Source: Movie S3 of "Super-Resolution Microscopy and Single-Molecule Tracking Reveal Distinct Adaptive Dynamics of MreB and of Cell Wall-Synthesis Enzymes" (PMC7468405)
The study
The authors use super-resolution microscopy and single-molecule tracking in living Bacillus subtilis, a rod-shaped bacterium, to study the motion of the actin-like protein MreB and of two cell wall-synthesis enzymes, RodA and PbpH, in normal growth and under osmotic stress.

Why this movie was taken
It is an example of the single-molecule tracking data for PbpH, a transpeptidase. Cells express PbpH fused to YFP at low level; the caption says from an ectopic chromosomal site, while the methods also mention the original locus. The caption names no stress treatment. The only signal is YFP fluorescence (grey), excited at 514 nm in a slim-field microscope. Most fluorophores are first bleached so that single molecules can be seen; whether this file includes that bleaching phase is not stated. One panel, with no cell outline, clock or scale bar. Exposures are 20 ms (50 per second), played at 50 frames per second; about half of the file's frames appear to be repeats.

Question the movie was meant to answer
How do individual PbpH molecules behave in living cells on a 20 ms time scale?

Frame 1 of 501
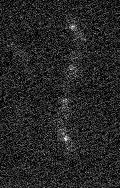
Bacillus subtilis elongates by inserting new peptidoglycan into its side wall. From other work, MreB filaments lie beneath the membrane and help orient the Rod machinery, RodA polymerises glycan strands, and class B transpeptidases such as PbpH and its redundant relative PBP2A cross-link them through peptides. PbpH is anchored by one transmembrane helix with its catalytic domain outside, so it should move mainly within the membrane. An enzyme held in a working complex advances only tens of nanometres per second, under a nanometre or so per 20 ms exposure, and would look fixed; one diffusing as freely as mobile PBP2A (about 0.6 square micrometres per second, PMC11940910) would cover roughly 0.2 micrometres in that time and smear. The movie can therefore separate bound from searching molecules, but it cannot show cross-linking itself.

At this moment PbpH-YFP gives compact spots on weak, elongated haze, arranged in a broken line that probably follows rods lying end to end, with a fainter patch off to one side. The two sharpest spots fit one or a few PbpH molecules that stayed nearly still during the exposure. The haze could be mobile or out-of-focus PbpH, remaining unbleached molecules, or autofluorescence. Without outlines I cannot assign spots to side wall, septum or pole, and one frame cannot show how long any molecule stays put.

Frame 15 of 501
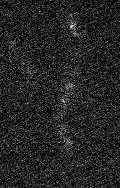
Over about 0.28 s, PbpH-YFP behaves like a mixture of confined and mobile molecules. Taken together, these exposures outline the chain as two short terminal cells flanking a longer stretch, with the faint oblique patch forming a second rod. In the terminal cell nearer the second rod (the near cell), a compact spot keeps its place close to mid-cell, off to one side, not at the pole. It weakens into a streak for two or three exposures near the end, then is compact again, so one enzyme could be held at a wall-synthesis site with a blink or brief excursion, or another could have replaced it.

The far terminal cell also concentrates PbpH near its middle, but the signal there is broader, loosens and dims by the end, suggesting several molecules. In the middle stretch an early patch fades while a compact one appears further along and then broadens; nearer the far cell a weaker spot keeps recurring at one place. Such reshuffling is far too fast for Rod-complex advance, so membrane diffusion probably contributes, along with blinking and photon noise. Several emitters share each region, so I cannot link spots into single-molecule tracks or see bleaching yet.

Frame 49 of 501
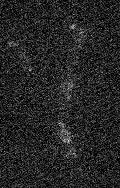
PbpH-YFP now shows a clearer contrast between long and brief confinement. Over about 0.7 s, the spot near mid-cell in the near cell stands out in every exposure, dimming and recovering while fainter signal beside it comes and goes. That fits an enzyme held at one site with mobile neighbours, though replacement by another molecule remains possible. A working Rod complex would advance only tens of nanometres in this time, so staying put cannot distinguish active synthesis from idle binding.

In the middle stretch, a sharp spot switches on where there had been only haze, lasts four exposures, is lost for two, returns at the same place and similar brightness for about six more, then vanishes within one exposure. This all-or-none behaviour over roughly 0.24 s is what one PbpH molecule would give if it paused, blinked or briefly strayed, then left or bleached. Nearer the far cell, the recurring weaker spot lights again at least twice. The far terminal cell stays broadly occupied around its middle and brightens for a few exposures, suggesting several PbpH molecules, some mobile. Overall bleaching is still not evident.

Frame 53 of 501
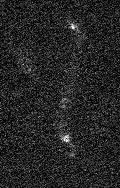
Over roughly 80 ms, PbpH-YFP becomes more confined near mid-cell in both terminal cells while staying mobile between them. In the far cell, where I inferred several molecules, broad signal sharpens over successive exposures into one compact spot, and the haze toward the middle stretch weakens. The simplest reading is that a diffusing PbpH slowed or was captured there, since a slower molecule smears its photons less. A mobile neighbour leaving, blinking or bleaching, or movement into focus, could look similar. In the near cell, the long-lived spot stays put in every exposure and brightens, supporting continued confinement rather than chance returns.

In the middle stretch, a diffuse patch is joined by a second one further along, the two are then bridged by a streak, and only the further patch remains clear, at the place used repeatedly before. One PbpH diffusing along the membrane could explain the shift, but the overlap of both patches makes two molecules, one fading, equally plausible. In the second rod, PbpH sharpens toward the inner end for about three exposures, a brief stop there. Whether any newly confined enzyme is cross-linking wall cannot be told.

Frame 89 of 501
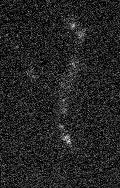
PbpH's confinement loosens gradually in both terminal cells over about 0.7 s. In the far cell, the captured spot stays bright for roughly 0.2 s, keeps a weaker core at nearly the same place, then broadens into an elongated cluster late on. Release of one molecule among mobile neighbours, or bleaching, would fit; the region evidently retains PbpH without holding one molecule rigidly.

In the near cell, the mid-cell spot remains compact in most exposures, dimming twice, and in the last ten or so it weakens as a second patch grows toward the junction with the next cell. One of the two final patches is still at the old site, so a bound enzyme beside a mobile one explains this as well as release does.

Between them, PbpH makes one bright stop near that same junction: it appears weakly, peaks in the next exposure and is mostly gone 20 ms later. It is too bright to be photon noise, so a pause of about 40 ms is likely. Further along, the recurring spot of the middle stretch is occupied through much of the interval. In the second rod, PbpH stops near the inner end for about three exposures and otherwise redistributes along its length.

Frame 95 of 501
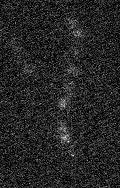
PbpH is held strongly again at the recurring site in the middle stretch, nearer the far cell. Over about 120 ms, a weak elongated patch there brightens, contracts into a sharp spot for two exposures, then broadens at nearly the same place. One diffusing PbpH probably slowed in a small membrane zone, perhaps by binding a wall-synthesis complex briefly, and then loosened. Two overlapping molecules, blinking, or movement into focus could give the same sequence. Because earlier stops fell at this place too, something local probably favours it.

In the near cell, PbpH at mid-cell keeps weakening: of its two patches the mid-cell one fades more, signal stretches toward the junction with the next cell, and it ends dim. Release, bleaching or a blink beside a mobile neighbour all remain open. Just past that junction a small spot persists for two exposures and disappears, consistent with a short pause. The far cell keeps its PbpH around mid-cell but as an elongated cluster, so that region still holds several, partly mobile molecules, and a faint spot begins to show at its outer pole.

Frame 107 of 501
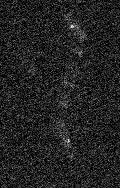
PbpH returns to its mid-cell site in the near cell after a gap of only about 60 to 80 ms. Over this 0.24 s, the weak streak there gathers within three exposures into a spot that then keeps the same place to the end, with diffuse signal beside it. So short a gap fits a blink or brief excursion as well as replacement by another molecule, and it argues against bleaching as the sole explanation for the loss.

The confinement in the middle stretch was loosening: the compact patch broadens, sharpens once more, and spreads into haze that still brightens weakly at the old site for several exposures, consistent with slow escape or exchange. In the far cell, PbpH leaves its mid-cell core and reappears as a sharp spot about half a cell width nearer the outer pole, with dim signal between appearances. Two neighbouring stops therefore serve this cell, used by one hopping enzyme or by different ones. A weaker spot recurs at its outer pole through much of the interval, suggesting that the pole also holds PbpH.

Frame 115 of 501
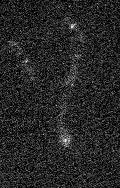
PbpH behaves differently in the two terminal cells over about 0.16 s, although both began with a compact spot. In the near cell, PbpH-YFP keeps its mid-cell place throughout, dimming for one exposure and recovering, which is best explained by an enzyme held at one site. Binding to a wall-synthesis complex is a plausible anchor, though unproven.

In the far cell, the spot at the stop nearer the outer pole lasts about two exposures, then spreads into a patch and a thin streak before gathering near mid-cell into a bright core with a broad halo. Release and renewed slowing of mobile PbpH would fit. The core lies back toward the main mid-cell site, and its halo suggests several emitters or continuing local motion, so tight rebinding at the stop just left is not the best reading. A weaker spot at the outer pole persists for most of the interval and fades before the core forms.

In the second rod, a small PbpH spot partway along stays for about four exposures, is lost in diffuse signal, then returns nearby, while weaker signal extends along the rod. A blink, brief excursion or exchange is possible. PbpH in the middle stretch is mostly diffuse.

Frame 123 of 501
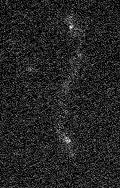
PbpH drops out of the near cell's mid-cell site for a single exposure in this 0.16 s and is back in the next. The spot is compact for three exposures, gives way to weak signal once, returns broadened with a brighter core, and settles at the old place. A gap of about 20 ms fits a blink or a very brief excursion of a held molecule better than release followed by a new search, though a mobile neighbour probably adds the breadth on return. The site can therefore still be read as nearly continuously occupied.

In the far cell, PbpH's core and halo spread into a dimmer cluster, then gather again at the stop nearer the outer pole, supporting several emitters that shift between neighbouring places.

In the second rod, the PbpH spot fades into haze and a weaker one appears further along toward the inner end, perhaps after diffusion, perhaps a different molecule. PbpH in the middle stretch is mainly spread along the cell, but a bright patch forms there near the end and is gone in the next exposure, a fleeting stop.

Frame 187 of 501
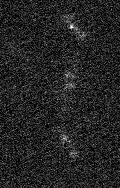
PbpH keeps occupying the same mid-cell zone of the near cell for the whole of this 1.3 s, although its neighbours keep moving. PbpH-YFP is compact there in nearly every exposure, with dropouts lasting only a single 20 ms exposure, while fainter signal comes and goes on both sides. A freely diffusing enzyme could explore much of a cell in that time, so the zone probably traps PbpH. YFP bleaches with a half-life near 1.2 s in comparable experiments (PMC11940910), so one molecule could have lasted this interval, but rapid exchange is equally possible, and a wall-synthesis complex is only one possible anchor.

In the far cell, a bright mid-cell core loosens, tightens, nearly disappears and recovers, while a second patch grows clearer at the outer pole. Mid-cell and pole are thus both favoured there, although mobile molecules may link them.

In the middle stretch, PbpH returns several times to the recurring site nearer the far cell, for about 0.1 to 0.2 s each, with diffuse enzyme around it; two adjacent patches appear closer to the middle at the end. In the second rod, faint, shifting signal suggests mostly mobile enzyme. General bleaching is still not obvious.

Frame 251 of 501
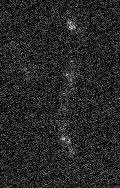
PbpH stays at the near cell's mid-cell site throughout this 1.3 s, while the far cell loses much of its own. In the near cell, PbpH-YFP stands out in every exposure; it thins for a few while a spot shows toward the junction with the next cell, then brightens again at the same place. A stably occupied site with changing neighbours fits better than a trap that empties, though fast exchange would look the same.

In the far cell, the mid-cell core is missing for much of the first 0.7 s, leaving haze, while the outer pole holds a spot repeatedly, so the pole is a reused stop. PbpH then returns mainly to mid-cell. The cell's total signal is about a quarter lower than in the previous interval, so some molecules have probably bleached despite the recovery.

PbpH in the middle stretch spreads into streaks but also settles for about 0.1 to 0.2 s at several places, including the recurring site and a cluster of stops nearer the centre, with one fleeting sharp spot toward the far cell. In the second rod, a sharp spot and a separate patch appear briefly, then fade, probably short pauses.

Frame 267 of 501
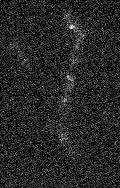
PbpH tightens in both terminal cells, but only the near cell keeps its hold through this 0.32 s. There, the mid-cell PbpH-YFP patch stays above its surroundings in every exposure, stretches for a time toward the junction with the next cell, then contracts and brightens at the same place. A mobile neighbour moving off a held molecule explains this; a new molecule settling beside it is also possible. Signal still trailing from the spot suggests that mobile PbpH persists there.

In the far cell, an elongated group fades, gathers near mid-cell for about 0.1 s, then abruptly becomes a dim, diffuse patch. That sequence fits a short capture followed by release, although bleaching or blinking could end it equally fast. A weak spot shows at the outer pole during the same capture.

In the middle stretch, PbpH begins with a compact patch near the centre, spreads along the cell, and ends with two weak spots, one at the recurring site nearer the far cell, so the late slowing is probably at favoured places. The second rod shows only faint, shifting signal.

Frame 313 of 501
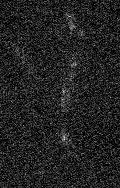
PbpH is bound most brightly at the near cell's mid-cell site during this 0.92 s, while other stops form and break. PbpH-YFP there stays compact in almost every exposure, peaks past the middle of the interval, and weakens only in the last few, when a separate patch lies toward the junction with the next cell. Arrival of a second molecule and its later loss would fit; so would changes in focus or blinking.

In the far cell, PbpH gathers, stretches along the rod and fades for roughly 0.3 s, then forms a compact core near its old mid-cell position. This return fits recapture or exchange at a favoured site, and rules out permanent bleaching of all emitters there.

In the middle stretch, PbpH first shows neighbouring patches, then a sharp spot that stays at one place for at least five exposures and disappears within one, about 0.1 s of clear arrest. That abrupt end suggests a single molecule that bleached, blinked or escaped. In the second rod, a point-like spot holds the outer pole for four exposures, about 80 ms, then fades: a real stop rather than noise.

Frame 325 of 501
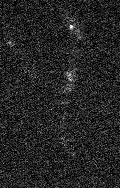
PbpH leaves the near cell's mid-cell site for about 80 to 100 ms, the longest gap there so far, and then returns. PbpH-YFP first thins at the site, and for about four exposures the remaining signal lies mainly toward the junction with the next cell; it gathers again at the old place and stays compact for the last five exposures. A molecule moving toward the junction and back would fit, but so would bleaching or a blink followed by capture of another PbpH. Return to the same place suggests that the site outlasts the molecule on it.

In the middle stretch, diffuse PbpH gathers into a compact spot, which then brightens and elongates. Two neighbouring patches follow, and the one nearer the near cell becomes dominant. One molecule stepping between short stops, or two molecules trading brightness, fits equally.

In the far cell, PbpH spreads, partly regathers near mid-cell and finally dims, while a weak spot shows at the outer pole, consistent with release, blinking or bleaching.

In the second rod, PbpH reappears at the outer pole and stays through the last six exposures, a hold of at least 0.12 s.

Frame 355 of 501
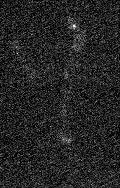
PbpH holds the near cell's mid-cell site through almost all of this 0.6 s, so the return I described there was lasting. The PbpH-YFP spot broadens and tightens, and dims sharply into an arc for only one exposure; a diffuse patch comes and goes toward the junction with the next cell. Its centre wanders by roughly a tenth of a cell width, little more than such weak signals allow, so a single small zone with changing neighbours is a sufficient reading, although exchange or blinking cannot be excluded.

In the far cell, PbpH recovers from scattered signal to a mid-cell patch, spreads, regathers almost where it was, and becomes weak again, supporting a favoured but poorly retained site there.

In the middle stretch, PbpH alternates between patches near the centre and a streak, settles for about 0.1 s at the recurring site nearer the far cell, then becomes faint. Diffusion away or bleaching could explain that loss. In the second rod, the outer-pole hold lasts a few more exposures, making about 0.2 s in all, and the same pole is occupied twice more, once for roughly 0.15 s. That pole is therefore a reused stop.

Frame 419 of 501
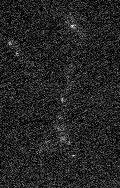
PbpH occupies the near cell's mid-cell zone throughout this 1.3 s, now at two close places. PbpH-YFP weakens there for about 0.2 s as signal shows toward the junction with the next cell, regains its core, loosens again for an exposure or two, and sharpens. Taken together, these exposures show a second peak about a third of a cell width from the first. Two molecules, or one stepping between neighbouring stops, could do this; exchange remains possible.

The far cell regains a steadier mid-cell spot for much of the interval before spreading into a cluster near the end. At its outer pole a weak spot comes and goes at one place, as before.

In the middle stretch, PbpH shifts between patches and streaks but returns repeatedly to the recurring site, where it ends as a small spot; a further stop appears for 0.1 s or so nearer the far cell. In the second rod, PbpH revisits the outer pole several times for about 0.05 to 0.15 s and is there at the end, with another spot nearby. These returns fit diffusion interrupted by short dwells at preferred places.

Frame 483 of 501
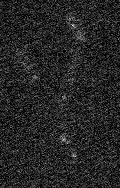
PbpH's hold on the near cell's mid-cell site weakens in the last third of this 1.3 s. PbpH-YFP first marks that place strongly, with its brightest exposures before the middle of the interval, then grows dimmer while a patch toward the junction with the next cell persists more often. Fewer molecules at the site, shorter stays or bleaching could each explain this; the site is never empty for more than an exposure or so.

In the far cell, PbpH sharpens near mid-cell, fades to a dim patch for a few exposures and recovers. The outer-pole spot disappears and returns at the same place several times, so it is a reused stop.

In the middle stretch, PbpH alternates between streaks and weak spots that recur at the known stops near the centre and nearer the far cell, while another place close to the far cell is occupied for up to 0.2 s. In the second rod, both poles are occupied early, then the outer pole is revisited repeatedly for about 0.1 s or more at a time, and the inner pole lights weakly at the end. One shuttling enzyme or different molecules could do this.

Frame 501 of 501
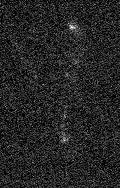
PbpH ends the movie with a fresh stop at the near cell's mid-cell site, after about 0.36 s of unusually unsteady occupancy. PbpH-YFP first marks both this site and a patch toward the junction with the next cell, is sharpest for a few exposures at the latter, returns to mid-cell, shifts partway between them for about three exposures, and finally condenses at mid-cell as the neighbour fades. One enzyme moving between two nearby places could do this, as could two molecules alternately binding, blinking or bleaching.

In the far cell, PbpH broadens, dims and tightens without leaving its mid-cell site; the outer-pole spot fades early and flickers back for about two exposures near the end. In the middle stretch, a weak spot keeps to the recurring site for several exposures and is faint at the end. In the second rod, PbpH shifts from the inner pole to a mid-rod patch, which lingers and then fades.

Overall, PbpH appears to alternate between membrane diffusion and short dwells at reused sites. Total signal has fallen by roughly a quarter since the start, so slow bleaching accompanies this. Without single-molecule tracks, exchange and blinking remain alternatives, and catalysis is unseen.

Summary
*Bacillus subtilis* elongates by building peptidoglycan into its side wall. From other work, PbpH cross-links new glycan strands and, held by one transmembrane helix, can search the membrane between stops. Over about 10 s, PbpH-YFP showed one long-lived hold among many short ones in a chain of rods and a separate second rod. In the terminal cell nearer the second rod (the near cell), a compact spot close to mid-cell, not at the pole, stood out in about 97% of exposures; its longest gap was about 80 ms (frames 316 to 319), and it became unsteady only near the end. The far terminal cell also favoured a mid-cell site, held less tightly and flanked by stops nearer its outer pole. The middle stretch and the second rod gave briefer stops, many returning to the same places. Total signal fell by roughly a quarter, mainly in the far cell and middle stretch, so slow bleaching accompanied repeated local recovery.

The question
The movie answers the question partly. PbpH probably has at least two states: confined molecules, seen as sharp spots at fixed places, and mobile ones, suggested by streaks and haze that change within a few exposures. The clearest single stops began or ended within an exposure or two and lasted about 0.1 to 0.25 s (frames 37 to 48, 300 to 304, 320 to 330). Later tracking of the related PBP2A likewise separates slow and mobile populations, near 0.08 and 0.57 square micrometres per second (PMC11940910). However, several emitters share each region, and blinking, bleaching or exchange could mimic transitions. Without linked tracks, I cannot give diffusion constants, true dwell times or state fractions, nor show that confined PbpH is cross-linking wall.

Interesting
First, the near cell's site outlasted what one fluorophore would usually allow: YFP half-life is about 1.2 s in comparable work (PMC11940910), yet the spot persisted for about 10 s at roughly the brightness of the single short stops. I suspect successive molecules occupying one site; confidence is moderate. It drifted by little more than a tenth of a cell width, whereas a Rod complex moving at about 41 nm/s would cover about 0.4 micrometres. A paused complex (pauses last tens of seconds in PMC11208587), a future division site, or another anchor could fit. Imaging with membrane dye, MreB, RodA and a division marker would help.

Second, favoured places lay near mid-cell in both terminal cells and at poles of the far cell and second rod. Brightness at the near cell's mid-cell site and beside its junction was uncorrelated over the movie, so hopping between them is not supported as a rule, although it may happen (frames 483 to 501). Sparse, photostable HaloTag labelling with two-colour tracking could separate hopping from exchange.

Third, dwells in the middle stretch were shorter than at the near cell's site, perhaps reflecting fewer or weaker binding sites; confidence is moderate. In the companion YFP-MreB movie, even the steadiest spots stood out in at most about 80% of exposures. Comparing dwell times by cell position, in catalytically inactive PbpH and after RodA depletion, would test dependence on synthesis; fixed cells would control for blinking.

